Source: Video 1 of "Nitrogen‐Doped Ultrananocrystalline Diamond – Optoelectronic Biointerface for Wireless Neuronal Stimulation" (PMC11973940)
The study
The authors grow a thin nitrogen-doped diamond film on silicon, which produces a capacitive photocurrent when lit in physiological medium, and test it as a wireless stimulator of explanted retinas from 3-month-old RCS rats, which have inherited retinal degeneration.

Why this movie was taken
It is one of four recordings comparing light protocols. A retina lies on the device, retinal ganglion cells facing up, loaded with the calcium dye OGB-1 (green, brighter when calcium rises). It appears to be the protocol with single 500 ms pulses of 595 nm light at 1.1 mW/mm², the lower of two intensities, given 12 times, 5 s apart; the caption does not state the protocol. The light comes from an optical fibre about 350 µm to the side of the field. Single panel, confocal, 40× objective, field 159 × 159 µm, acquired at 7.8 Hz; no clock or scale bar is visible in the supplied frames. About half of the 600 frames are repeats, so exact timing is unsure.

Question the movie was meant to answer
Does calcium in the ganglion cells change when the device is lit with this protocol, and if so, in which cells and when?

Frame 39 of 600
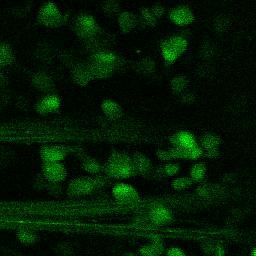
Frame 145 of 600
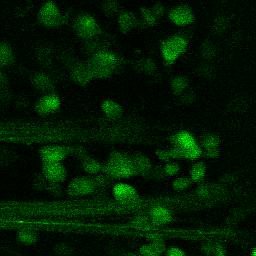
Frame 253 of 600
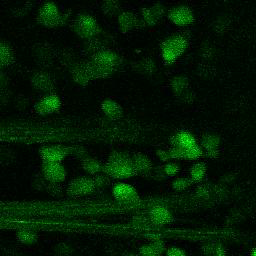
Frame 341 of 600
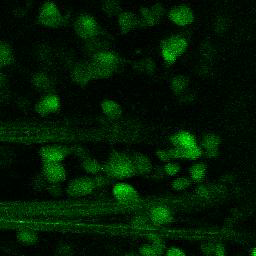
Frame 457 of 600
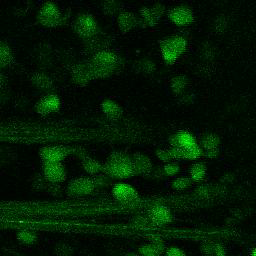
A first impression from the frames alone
One cell takes up calcium mainly after light-off, while a close neighbour responds at light-on. The notes' traces show the pale soma rising by a few to about ten per cent mostly after each half-second step ends. The bright soma, only a cell or two away, peaks within the first quarter second of light. At two late pulses, near frames 390 and 429, the pale soma also rises at light-on. Established knowledge: a capacitive photocurrent reverses at light-off, and ON and OFF pathways can also split responses by edge. Inference: the opposite current phases may favour different cells because of their geometry or axon orientation, or a surviving OFF pathway or rebound may be acting. If the current itself selects the cells, pulse edges could address different cells. Residual photoreceptor signalling must be excluded first.

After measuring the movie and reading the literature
A few retinal cells answer when light switches off
On a light-driven diamond stimulator, a few ganglion-layer cells of one degenerated rat retina raised calcium when the light switched off, while cells about 20 µm away responded as it switched on; the cause is untested.

Not tested, and needed for the cause: synaptic blockers, patch recording, bare silicon at the higher intensity, a second retina. Everything below is one field of one retina.

The first reader saw a pale soma brighten after each half-second pulse, beside a bright soma that responds when the light starts. A faint leak of the stimulus light into cell-free pixels gives a precise clock. With the leak removed, the pale cell rises 7.8 +/- 0.6% after light-off, above 5% in 12 of 12 pulses. Nine pulses are OFF-only; three also have an ON response. The bright neighbour starts about 26 ms after light-on. The touching large cell shows no OFF rise.

In V2, four times brighter, two other cells respond almost only at light-off, OFF exceeding ON in 12/12 and 11/12 pulses, starting 13 and 6 ms after the edge. In V4, with 50 ms flashes of the same brightness, both are flat during the first flash and rise after it ends, before the second begins: 5.8 +/- 2.3% and 23.5 +/- 5.6%. With the light still on in V2 they stay at or below zero at that time. That rules out a fixed delay from light-on for these two, though each window has only 2-5 samples.

OFF-led cells are few: 1 of 5 fitted in V1 and 2 of 9 with stable timing in V2; most are ON-led. Several measurements do not fit a clean two-class scheme. The pale cell responds at ON in 12/12 V2 pulses; one V2 cell starts between the edges and three V4 sites start near 200 ms; V3 cannot resolve the edge.

The film's photocurrent reverses at light-off and, for half-second pulses, that phase is smaller. The best reading, inferred, is that a few cells are excited by the reversed polarity. Rebound, current acting through bipolar cells, and a residual cone OFF pathway remain open; the bare-silicon control covers only low intensity.

The paper does not report this: its criterion merges the two edges and Fig. 7 does not show them. The images of S5 and S6 could not be opened. The nearest paper, PMC10097427, models opposite polarisation of the two cell faces and free-membrane depolarisation at light-off but does not split cells by edge. What is left as new is neighbouring retinal cells divided by light-on and light-off on a photocapacitor: a new case of a known principle.

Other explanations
1. Reversed current acting on bipolar cells or remnant photoreceptors, then by synapse (about 15%, inside the 72%). For: network-mediated responses in RCS retina (PMC5816604). Against: start 6-13 ms after OFF, though uncertainty is about +/-20 ms.
2. Rebound after a hyperpolarising ON phase (about 14%). For: same timing; cell (191,98) reads -2 to -8% while the light is on, which could be a real dip or over-subtracted leak. Against: ON current has mostly decayed by 500 ms (by eye).
3. Residual cone OFF pathway or other intrinsic light response (about 9%). For: it would follow both pulse lengths; no blocker was used. Against: short start time; a fourfold brightness step recruits cells at intensities that should already saturate photoreceptors (established knowledge); authors state no intrinsic light response, with a bare-silicon control at 1.1 mW/mm2 only. That control cannot speak for the 2 OFF cells, which need 4.3.
4. Light leak, subtraction error or mixed causes (about 5%). Leak is zero after OFF; the OFF rise outlines single somas.
5. Fixed delay from light-on: rejected for the 2 OFF cells.
6. Bleed from neighbours: rejected for the pale cell.

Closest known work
Nearest: PMC10097427 (opened), organic photocapacitors under cultured neurons. Same: biphasic capacitive current; a model in which attached and free membrane polarise oppositely and the free membrane depolarises at light-off. Differs: with 5-20 ms pulses excitation falls within the light; only 0.5-3 ms pulses give excitation after it, as late ON excitation; no split of cells by edge; no retina.
PMC5816604 (opened): photovoltaic subretinal implant, RCS rat. Same: an 'OFF' response at the end of stimulation. Differs: it is a longer response to the last pulse of a 20 Hz train in cells that also answer each pulse.
PMC8968170 (opened): anodic pulses alone excite hippocampal axons by virtual cathodes. Same principle; wired electrodes, population spikes.
PMC11582505 (opened, a check, no match for my words). PMC4778138, PMC5653866, PMC11070775, PMC6243018: listings only.
Left as new: neighbouring retinal cells split by light-on and light-off on a photocapacitor. Ten title-and-abstract searches found no report of it; that is limited coverage, and work outside PMC was not searched.

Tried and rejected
Whole-field brightness as a cell signal: partly light leak. Fixed delay from light-on: rejected for 2 cells. Pale cell as a fixed OFF type: rejected, ON in 12/12 V2 pulses. My 48-site screen (some sites overlap) found 0 hits in V1, even near the pale cell, whose three ON pulses dilute the step, 5 hits at 4 cells in V2, 0 in V3, and in V4 only the bright ON cell. Of the 4 V2 cells, the example cell is mixed and (24,235) fits 361 ms, so only 2 are kept. On all 12 V1 pulses the pale cell's fitted start is unstable (bootstrap SD 235 ms); the 516 ms value holds for the nine OFF-only pulses, chosen after seeing them. Some fits start before the light (-52 +/- 20 and -39 +/- 12 ms), so weak sites are not used for timing. V3 cannot separate the edges: the bright ON cell is also flat during the first flash there (0.3 +/- 2.2%). Phase scan dropped as a null because neighbouring phases contain the response.

